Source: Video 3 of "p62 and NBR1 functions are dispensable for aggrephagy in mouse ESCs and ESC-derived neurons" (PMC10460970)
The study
The authors use mouse embryonic stem cells, and neurons differentiated from them, to study the cargo receptors p62 and NBR1 in aggrephagy, the selective autophagy of protein aggregates. They edit the endogenous genes with CRISPR/Cas9 and compare tagged wild-type cells with mutant and knockout lines.

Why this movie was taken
It is part of the basic description of the tagged wild-type line, with no drug treatment described. Neurons at day in vitro 21 carry a streptavidin–mScarlet tag on endogenous p62 (red). DAPGreen (green) is a dye that fluoresces when incorporated into autophagosomes and lysosomes; it was added for 1 h 30 min. Yellow is overlap of red and green. Single merged panel, live spinning-disk confocal imaging with a 63x objective at 37°C. The time lapse lasts 4 min in total (214 frames, so about 1.1 s apart if evenly spaced). No clock or scale bar is shown.

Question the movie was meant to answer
Where is endogenous p62 found in living neurons, does its position change over time, and how does it relate to the DAPGreen signal?

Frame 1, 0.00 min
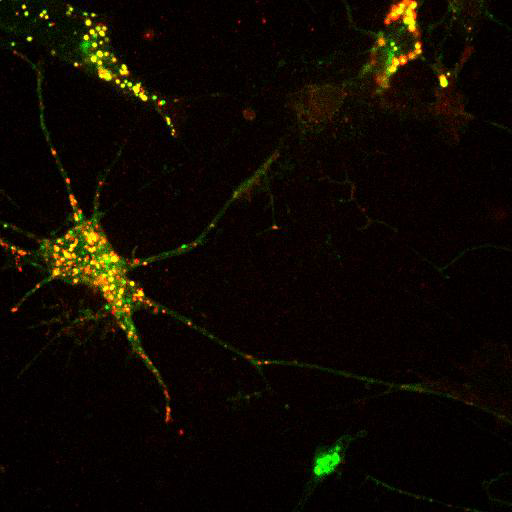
This neuron, three weeks in culture, holds most of its p62 in membrane-associated or aggregate-like bodies crowded into the soma, with a sparser population strung along its neurites. p62 is a cargo receptor: it oligomerises, gathers ubiquitinated proteins into condensates and binds LC3-family proteins, tethering cargo to the growing autophagosome. In other neurons, autophagosomes often form in distal axons and dynein carries them toward the soma, where lysosomes are concentrated and degradation is completed.

Here the tag reports endogenous p62, while DAPGreen marks autophagosomes and lysosomes. Many somatic puncta carry both, so much of the p62 there probably sits in or on autophagic or lysosomal compartments. mScarlet tolerates acid fairly well, so some of these may be autolysosomes holding undegraded tag. Several neurite puncta are dominated by p62, perhaps condensates not yet enclosed, whereas one in a process leaving the soma is mostly DAPGreen, an organelle with little detectable p62.

The cells differ: an elongated neighbour is filled with larger, rounded, double-positive bodies, while a small compact cell accumulates DAPGreen intensely with little p62, possibly a different or unhealthy cell. The coming minutes will test which p62 bodies travel, and whether DAPGreen travels with them.

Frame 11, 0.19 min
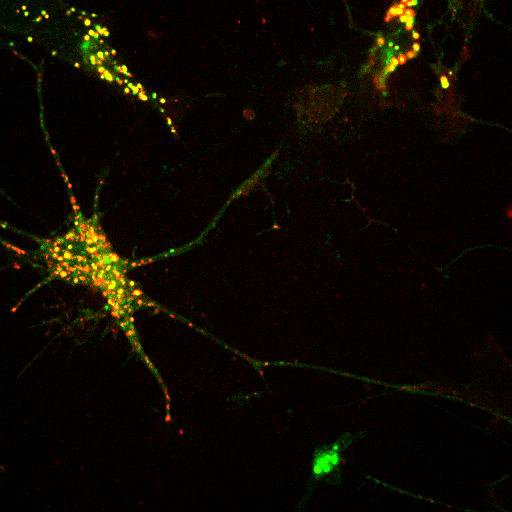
The neuron is transporting some of its autophagic and p62-positive bodies while holding others in place. In the process extending toward the faint neighbouring cell, the DAPGreen-rich organelle advances toward the soma, covering much of the distance in the first few seconds and then slowing. A jump followed by a near-pause fits motor-driven microtubule transport, plausibly dynein, although polarity is unknown if this is a dendrite. It stays poor in p62 even when slow, so it is probably a lysosome or an autophagosome with little p62 cargo.

p62-rich puncta rearrange near the soma, forming a short string at the base of that same process. Others, including the cluster at the tip of the lowest process, barely move, perhaps tethered or too large to haul. Somatic puncta jostle without net redistribution.

In the elongated neighbour, adjacent DAPGreen and p62 spots give way to a double-positive one; sequential channel capture of a moving organelle could explain this without fusion.

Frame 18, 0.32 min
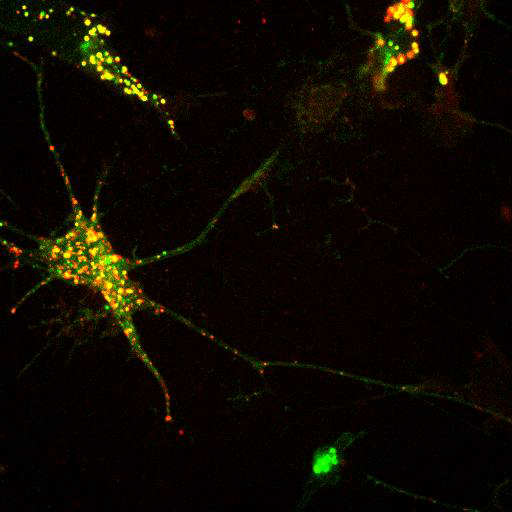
The neuron is now moving cargo outward as well as inward. In the branched process, a p62-rich punctum travels away from the cell body, covering about a third of the soma's width in some 8 s, which fits motor transport rather than diffusion. Kinesin is the obvious candidate, but in dendrites, where microtubule polarity is mixed, dynein could also carry cargo outward. It shows little DAPGreen, so it could be a condensate hitching onto a moving organelle, or p62 on a vesicle the dye labels weakly.

Beyond the branch point of the same process, a DAPGreen-rich organelle runs outward faster, by about three-quarters of a soma width in 8 s, so autophagic or lysosomal compartments are exported too. It starts with little p62, but by the end p62 signal lies on it or right beside it.

In the process toward the faint neighbour, the DAPGreen organelle only creeps toward the soma, while the p62 string at the base breaks up, so that row was a transient gathering. The p62 cluster at the tip of the lowest process stays put, and crowded somatic bodies mostly jostle locally. Transport involves a mobile minority.

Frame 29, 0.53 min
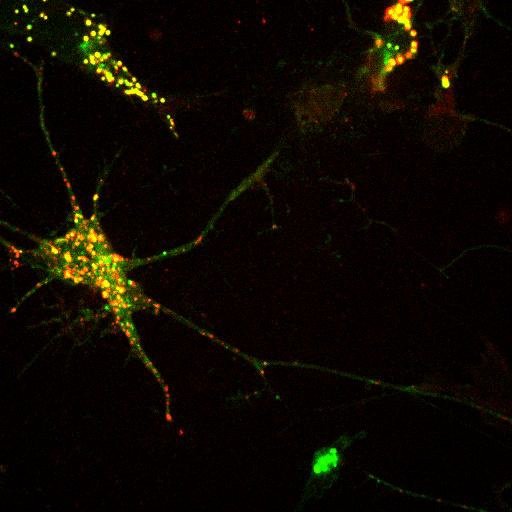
The neuron sends another p62 body outward, this time along the process that holds the DAPGreen-rich organelle. A p62-rich body appears at the base of the process and travels well over half a soma width in about 8 s, a sustained one-way run that fits microtubule motors, with kinesin the likely candidate. It reaches the DAPGreen organelle, which only wavers in place, and passes it without stopping or gaining detectable DAPGreen. Proximity alone therefore did not bring capture or fusion, and what halts the organelle does not block the track for other cargo. The p62 may ride on a weakly labelled vesicle or be a condensate linked to a motor.

In the main distal branch, by contrast, the outbound DAPGreen organelle keeps company with p62: both advance by a little under half a soma width, the p62 spot on it or just ahead, with a shared slow stretch of a few seconds. They could be tethered together or simply sharing a track.

In the short process beside the long one reaching the elongated neighbour, a double-positive body edges outward from the soma, again p62 and DAPGreen together. In that long process, the outermost p62 punctum slips slightly back and pauses, while the tip cluster of the lowest process stays fixed.

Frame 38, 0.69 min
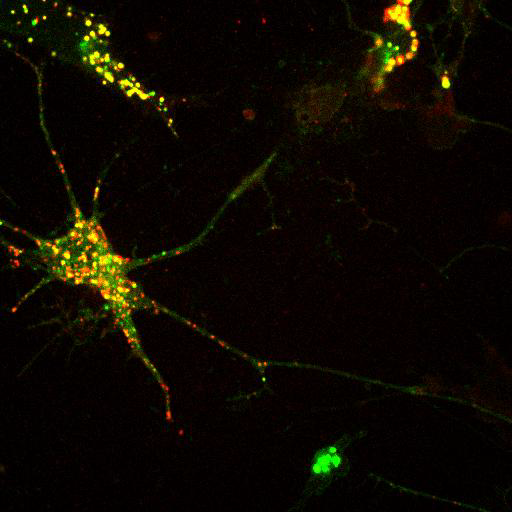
The neuron reverses one of its outward-bound p62 bodies. In the process holding the DAPGreen organelle, the p62-rich body halts for a few seconds, then heads back toward the soma, slowly at first and then faster, ending just distal to that organelle. Such a reversal suggests opposing motors on one cargo, or a switch between oppositely oriented microtubules if this is a dendrite, so the earlier run was not committed export. The DAPGreen organelle stays put and the two remain distinct.

Elsewhere, p62-rich puncta appear in a process on the opposite side, the inner one edging outward toward the other. In the branched process, a p62 body leaves the base and runs outward by about half a soma width. In its main distal branch, the travelling p62 spot draws ahead while the DAPGreen organelle pauses, then the organelle moves on too, so their pairing was temporary. In its side twig, another DAPGreen-rich organelle lingers, then jumps toward the junction, a stop-and-go inward move probably driven by motors. In the short process, the double-positive body shifts only slightly outward, now beside a p62-rich spot. Most somatic bodies still just jostle.

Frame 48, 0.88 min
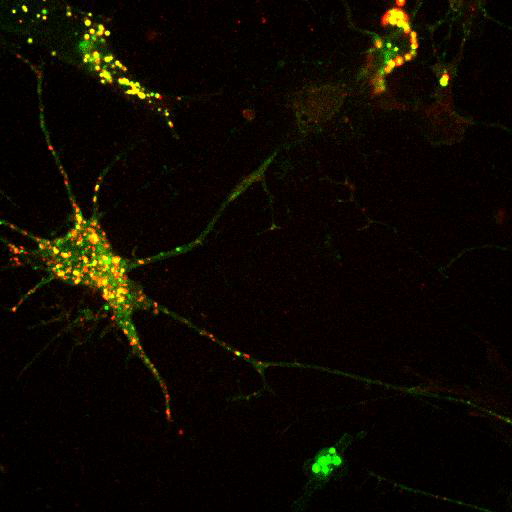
The neuron carries a DAPGreen-rich organelle out of the side twig and toward the soma. It reaches the branch point within about 2 s, turns into the parent process, then slows. It covers well over half a soma width, mostly in the first few seconds. Such a directed run through a junction fits motor-driven retrieval, plausibly by dynein. It ends next to a p62-rich body and now looks double-positive, which could be docking, but overlap or motion between channel captures is as likely.

In the process toward the faint neighbour, the DAPGreen organelle resumes moving, now outward, so its stall was a pause. The returning p62 body passes it and continues toward the soma, again without detectable capture. In the long process to the elongated neighbour, an inner p62 punctum runs inward and halts while the outer one barely shifts. The double-positive body in the adjacent short process resolves into a row of spots, either separating or simply better resolved.

In the soma, p62 bodies begin to thin out over the nucleus while the rest of the soma keeps its signal. They may be shifting aside, but a small change of focal plane would look the same.

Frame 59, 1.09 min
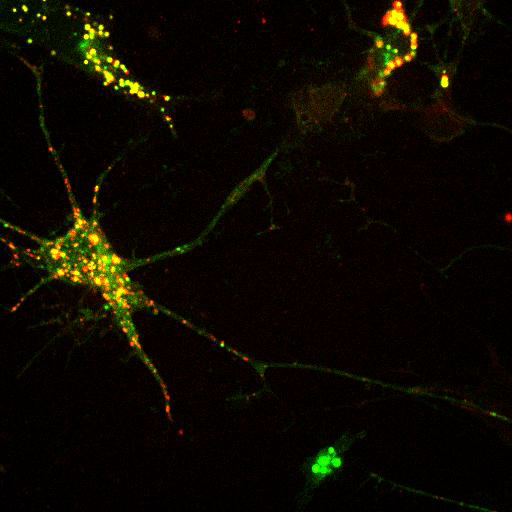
The neuron separates the DAPGreen-rich organelle retrieved from the side twig from the p62 body beside it. The organelle pauses next to that body for about 8 s, then moves roughly a quarter of a soma width farther inward while the p62 body stays near the branch point. The apparent double-positive state in my last note was therefore probably overlap or brief contact, not stable docking or fusion. A pause followed by renewed inward movement fits intermittent motor engagement. Farther out on the same process, another DAPGreen-positive spot also creeps inward.

In the process toward the faint neighbour, the returning p62 body fades into the crowded base of the soma, having probably rejoined the somatic pool or left focus. The DAPGreen organelle there has stalled again after its short outward shift. In the lowest process, the p62 cluster starts to creep back from the tip.

In the elongated neighbour, a double-positive body moves out to the base of a thin process, holds, then slips slightly back, so p62 and DAPGreen travel together there. The nucleus of the main soma is now clearly outlined by puncta lying around it, either a clearing or a shift of focus; the other somatic bodies mostly jostle.

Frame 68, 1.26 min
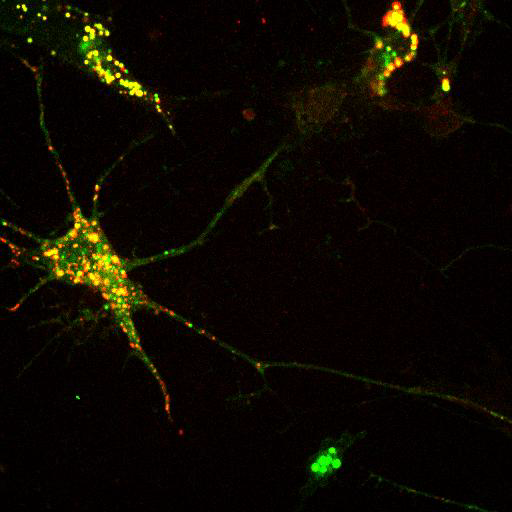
The neuron resumes inward transport of DAPGreen-rich organelles in two processes. In the branched process, the organelle retrieved from the side twig barely moves for a few seconds, then runs about half a soma width toward the cell body. It ends among p62 puncta but keeps a largely distinct signal, so the run gives no clear sign of capture. Meanwhile, a p62-rich punctum appears at the branch point early on and stays there, probably the body the organelle left behind, shifted slightly outward. The two cargoes would then be moving in opposite directions along one process.

In the process toward the faint neighbour, the stalled DAPGreen organelle pauses, then creeps inward by about a fifth of a soma width, undoing its earlier outward shift.

In the short process that ends in a p62 body, more p62 arrives from the soma side and draws into the tip, where it forms one elongated mass. This tip is being supplied by transport, so p62 can accumulate there by delivery and retention.

In the elongated neighbour, the double-positive body slips back closer to the soma, still carrying both labels. The p62 cluster of the lowest process barely moves now, but lies slightly behind the tip.

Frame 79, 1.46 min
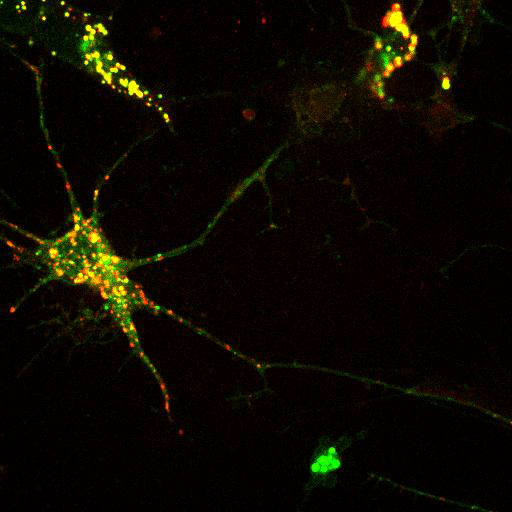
The neuron separates p62 and DAPGreen cargoes in one process and brings them together in another. In the short process, a p62-rich body leaves the double-positive one within about 5 s, advances outward and pauses, while its former neighbour slips slightly back toward the soma. These were therefore at least partly distinct bodies, not one organelle.

In the process toward the faint neighbour, a p62 body appears near the base and moves outward as the DAPGreen organelle creeps inward. They end side by side; capture or docking is possible, but the earlier passing without capture makes contact alone weak evidence.

On the opposite side, a DAPGreen organelle stalls for about 8 s, then runs outward beyond view, so outward traffic is not limited to p62. The organelle retrieved along the branched process moves farther inward, then can no longer be followed near the soma, possibly having joined the somatic pool. In the elongated neighbour, a double-positive body again advances into the tapering process, showing repeated back-and-forth movement.

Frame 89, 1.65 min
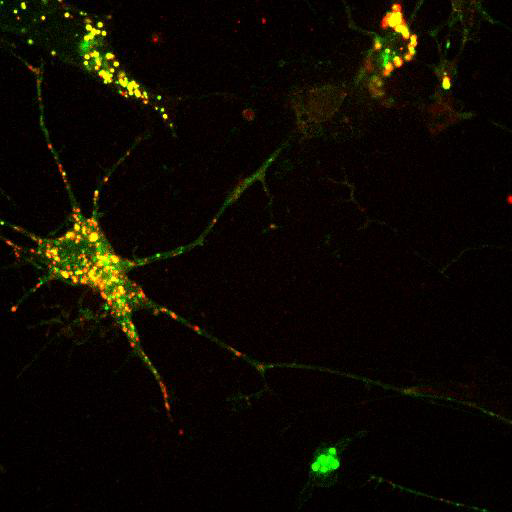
The neuron sends the p62 body away from the DAPGreen organelle it was touching, so their meeting in the process toward the faint neighbour was a brief encounter, not capture or docking. The p62 body runs outward, covering about a soma width in roughly 8 s before pausing for the last few seconds. On the way it also passes a second, smaller DAPGreen organelle that is heading inward from beyond the bend and covers about half a soma width. The first DAPGreen organelle hardly moves. Three cargoes behaving differently on one stretch of process fit separate motor attachments on shared tracks. The p62 body still carries little DAPGreen, consistent with a condensate or weakly labelled vesicle that has not entered detectable autophagic processing.

In the short process that ends in a p62 body, a double-positive body shoots out of the soma by about a third of a soma width in some 4 s, then stops partway, so p62 and DAPGreen leave the soma together there. In the branched process, the outer p62 body shifts modestly toward the branch point while the string at the base loosens.

The double-positive body in the process beside the long one, and the p62 nearest the tip of the lowest process, stay in place, while most somatic bodies only jostle.

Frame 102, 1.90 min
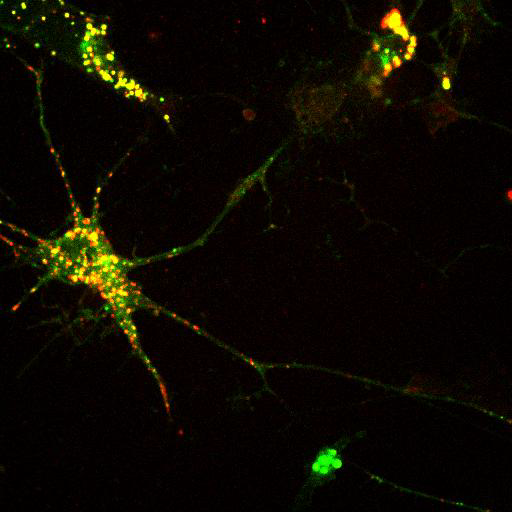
The neuron reverses the outward-bound p62 body again, showing that its runs in the process toward the faint neighbour are bidirectional excursions, not committed export. It starts back slowly, then runs inward across most of a soma width in about 15 s. A second p62 body crosses it near the bend, running outward by most of a soma width in about 7 s. The smaller DAPGreen organelle coming inward passes the larger one and is lost at the soma, while the larger one shifts outward by about a quarter of a soma width. It meets the returning p62 body, which ends just on the soma side, still spatially distinct, so this encounter also gives no sign of capture. Opposing motors, or mixed microtubule polarity if this is a dendrite, could produce the reversals.

In the branched process, a p62 body advances to the branch point, and other p62 already runs beyond it, covering nearly a soma width of the main distal branch in about 7 s, so p62 is delivered distally here. In the short process with p62 at its tip, the double-positive body holds its place.

The elongated neighbour retains a double-positive body in its tapering process as the string around it thins, through inward movement or focus loss. Somatic bodies still mostly jostle.

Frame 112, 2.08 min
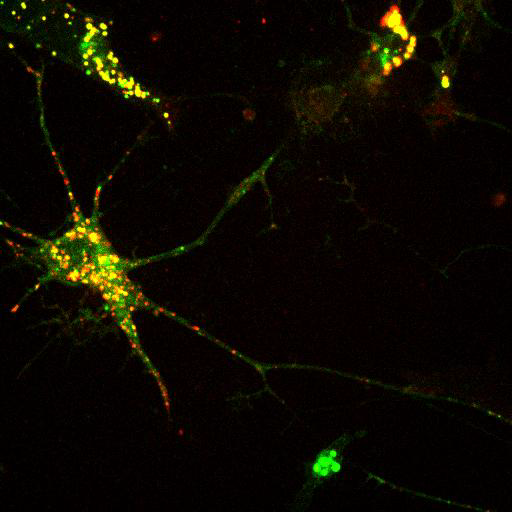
The neuron returns the shuttling p62 body to the soma, completing its excursion into the process toward the faint neighbour. It continues straight from its last meeting with the DAPGreen organelle and within about 5 s merges into the crowded base, where it can no longer be followed. The DAPGreen organelle creeps the other way, outward by about a tenth of a soma width. Their parting in opposite directions confirms that this encounter also ended without docking, and fits independent motor attachments on shared tracks.

In the branched process, the p62 body at the branch point is gone and one lies about a third of a soma width closer in, probably the same body reversing. In the short process with p62 fixed at its tip, the double-positive spot slips slowly inward, while the tip body stays put, so the process is open to transport and that body is probably anchored.

Somatic bodies still jostle without obvious exchange of p62 or DAPGreen.

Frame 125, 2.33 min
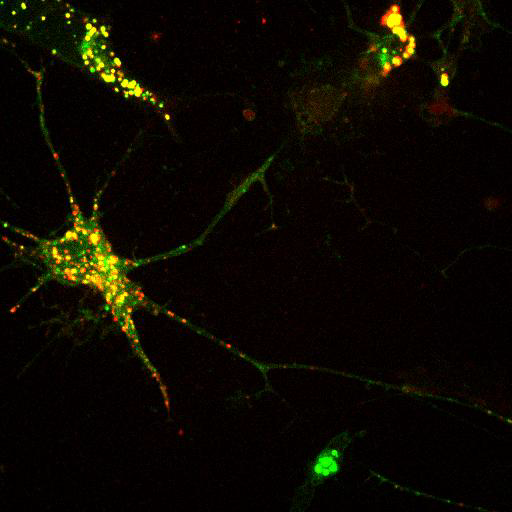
The neuron is now drawing p62 bodies inward along several processes at once. In the branched process, the inner p62-rich body moves toward the soma by about a quarter of a soma width in roughly 10 s, then starts to edge back out. The next one out makes a smaller inward shift, a brief outward excursion and a return, again suggesting opposing motors on one cargo. By the end another p62 body lies nearer the base, perhaps newly emerged from the soma.

In the short process next to the long one, the p62-rich cluster loosens and slides toward the soma, leaving smaller, partly double-positive spots at the base. This cluster is therefore probably a temporary queue of separate bodies, not one large aggregate.

The DAPGreen organelle in the process toward the faint neighbour stays nearly stationary while p62 reappears at the base, possibly another departure. The p62 body at the tip of the other short process stays put, and somatic bodies still mostly jostle.

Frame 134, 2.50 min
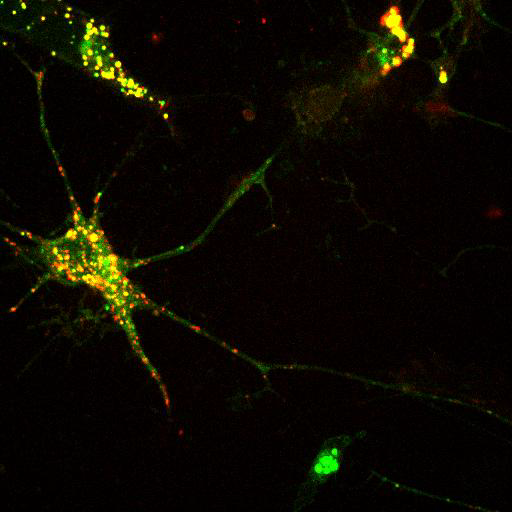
The neuron now sends cargo in opposite directions along different processes, so the inward drift in my last note was not a cell-wide retrieval. In the branched process the p62 bodies lie farther out again: the outer one advances slightly, while an inner one gains at least a fifth of a soma width. Cargo-by-cargo motor switching explains this better than a general signal.

In the short process beside the long one, a double-positive body emerges from the loosened cluster, moves outward within about 5 s, then stops. Its p62 and DAPGreen travel together, probably on one organelle or two closely attached ones. In the adjacent long process, a p62-rich body creeps inward in small steps.

On the opposite side, a DAPGreen organelle moves toward the soma in two short runs with pauses, ending beside p62 and looking double-positive. This could be contact or docking, but simple overlap is as likely. The DAPGreen organelle toward the faint neighbour and the fixed p62 tip body hardly move.

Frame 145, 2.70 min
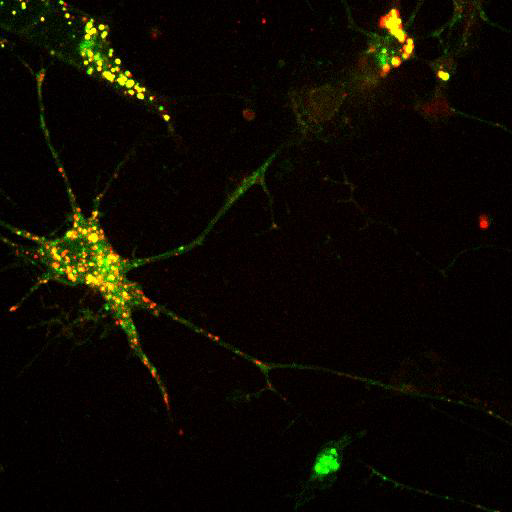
The neuron pushes p62 outward along the branched process while drawing cargo inward through several others, so direction is still set cargo by cargo. The inner p62 body creeps out almost continuously by about a quarter of a soma width, ending as two adjacent spots, perhaps separate bodies that had travelled together. The outer one waits for about 8 s, then runs to the branch point, fitting intermittent motor engagement. More p62 gathers at the process base, a possible supply of further cargo.

In the short process beside the long one, the partly double-positive cluster reverses, returning to the base within about 5 s, so its last advance was temporary. In the process with p62 fixed at its tip, the double-positive spot moves toward the soma while the tip stays anchored. On the opposite side, a p62-rich body also appears to run inward.

The DAPGreen organelle toward the faint neighbour remains stalled, and the p62 near that process's base fades, by retreat or focus loss.

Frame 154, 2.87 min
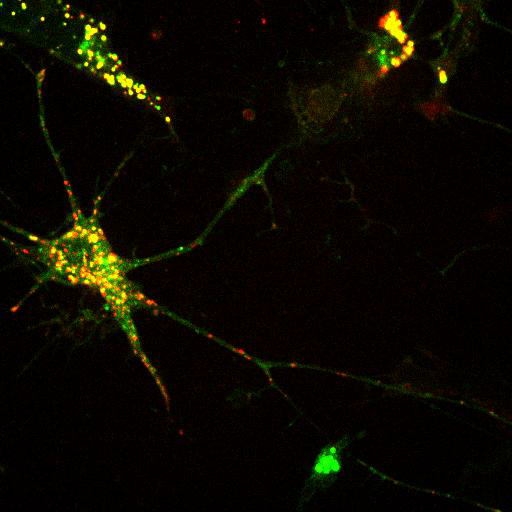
The neuron moves p62 past two places where cargo had earlier stopped or turned back. In the process toward the faint neighbour, a p62 body emerges from the soma and runs outward by most of a soma width in about 5 s. It draws level with the stationary DAPGreen organelle, then continues beyond it, still p62-rich. Repeated passing without visible capture strengthens the view that the two use shared tracks with separate motor attachments.

In the branched process, the p62 body at the branch point enters the main distal branch and advances nearly half a soma width, fast at first and then slowing. The bodies behind it shift outward as well, so this process is delivering p62 distally.

Direction remains local. In the long process to the elongated neighbour, a p62 body edges outward, then slides inward. In the lowest process, p62 leaves the outer cluster and slides toward the soma within a few seconds, leaving less behind near the tip, whereas the tip body of the short process stays anchored.

In the elongated neighbour, a DAPGreen organelle moves out, touches the double-positive body in the tapering process, then retreats as a separate spot, so this contact did not end in fusion.

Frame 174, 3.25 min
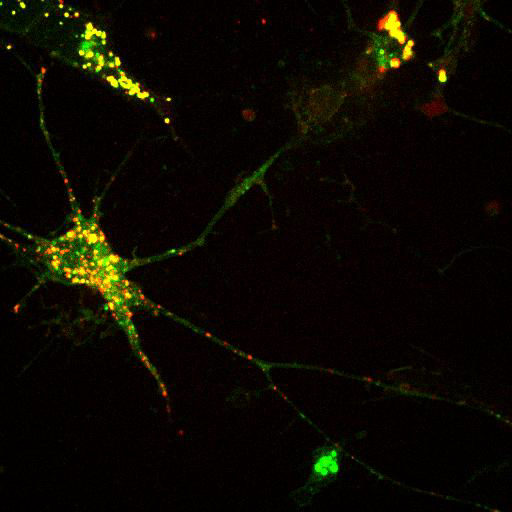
The neuron sends p62 farther down the branched process but turns another p62 body back. In the main distal branch, the leading p62-rich body advances by about a soma width over some 23 s, with one stop of about 5 s partway. The stop and restart fit intermittent motor engagement. Another p62 body enters the side twig and settles there. The faint stretch beyond the twig becomes visible as far as a distant neurite, and a DAPGreen organelle runs inward along it, so this is probably an existing thin process coming into focus or filling.

In the process toward the faint neighbour, the p62 body hesitates near the bend, then reverses and passes the DAPGreen organelle to its soma side. There it waits beside other p62 for several seconds. The DAPGreen organelle, after edging outward, then slides inward by about a fifth of a soma width and overtakes the waiting p62, which ends just distal to it. Both keep separate signals through two crossings, so there is no evidence of capture.

In the elongated neighbour, a small, increasingly double-positive body moves out and stops while a nearby DAPGreen organelle creeps inward. Maturation, channel offset or a focus change could explain its added signal. The p62 tip body of the short process stays anchored.

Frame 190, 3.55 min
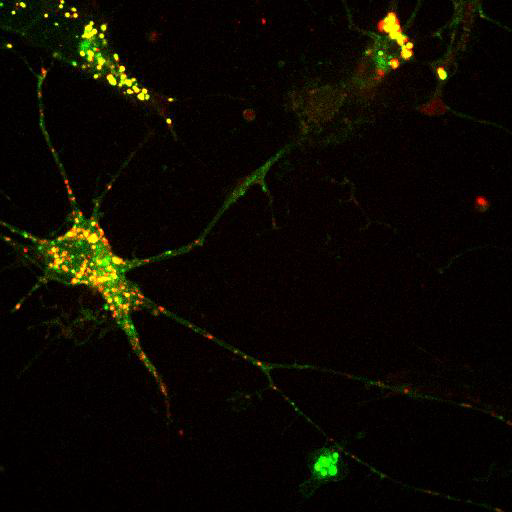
The neuron keeps shuttling p62 along shared tracks while organelles beside them barely move. In the process toward the faint neighbour, the p62 body slips inward past the DAPGreen organelle within about 4 s and continues toward the soma. Then, over roughly the last 5 s, a p62 body lies level with the organelle, passes outward and reaches the bend, either the same cargo reversing or a second one. The DAPGreen organelle shifts only slightly inward. Neither crossing visibly transfers label, so independent motor attachment remains the best explanation.

In the main distal branch, the leading p62 body runs outward by nearly half a soma width in about 9 s, then stalls. Another reaches the branch point behind it, so this process is still supplying p62 distally. In the long process to the elongated neighbour, a p62 body apparently leaves a pair near the base late in the interval and advances outward.

In the elongated neighbour, the DAPGreen organelle creeps in and is lost among double-positive bodies; fusion cannot be inferred.

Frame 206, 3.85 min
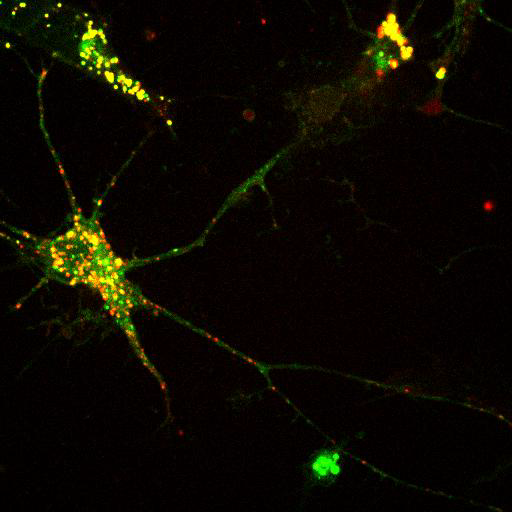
The neuron carries p62 past the bend in the process toward the faint neighbour, then turns it back, so this farthest outward run is again not committed export. The p62 body clears the bend within about 4 s and continues outward, then returns by about a third of a soma width over the last several seconds, probably the same cargo with opposing motors switching. The DAPGreen organelle barely moves until a slight late outward shift.

In the branched process, two p62 bodies meet and part. One leaves the branch point inward while another comes outward from nearer the soma. They overlap for about 2 to 3 s midway, then one continues toward the soma and the other reaches the branch point. Identities could swap while they overlap, but two separate bodies enter and two leave, so they did not coalesce.

In the short process beside the long one, a double-positive body leaves the base, advances for about 7 s and stops, with p62 close beside it, so export includes probable autophagic or lysosomal organelles. In the long process, a p62 body creeps outward by about a fifth of a soma width.

In the elongated neighbour, one double-positive body dims, through movement or focus loss; degradation cannot be inferred.

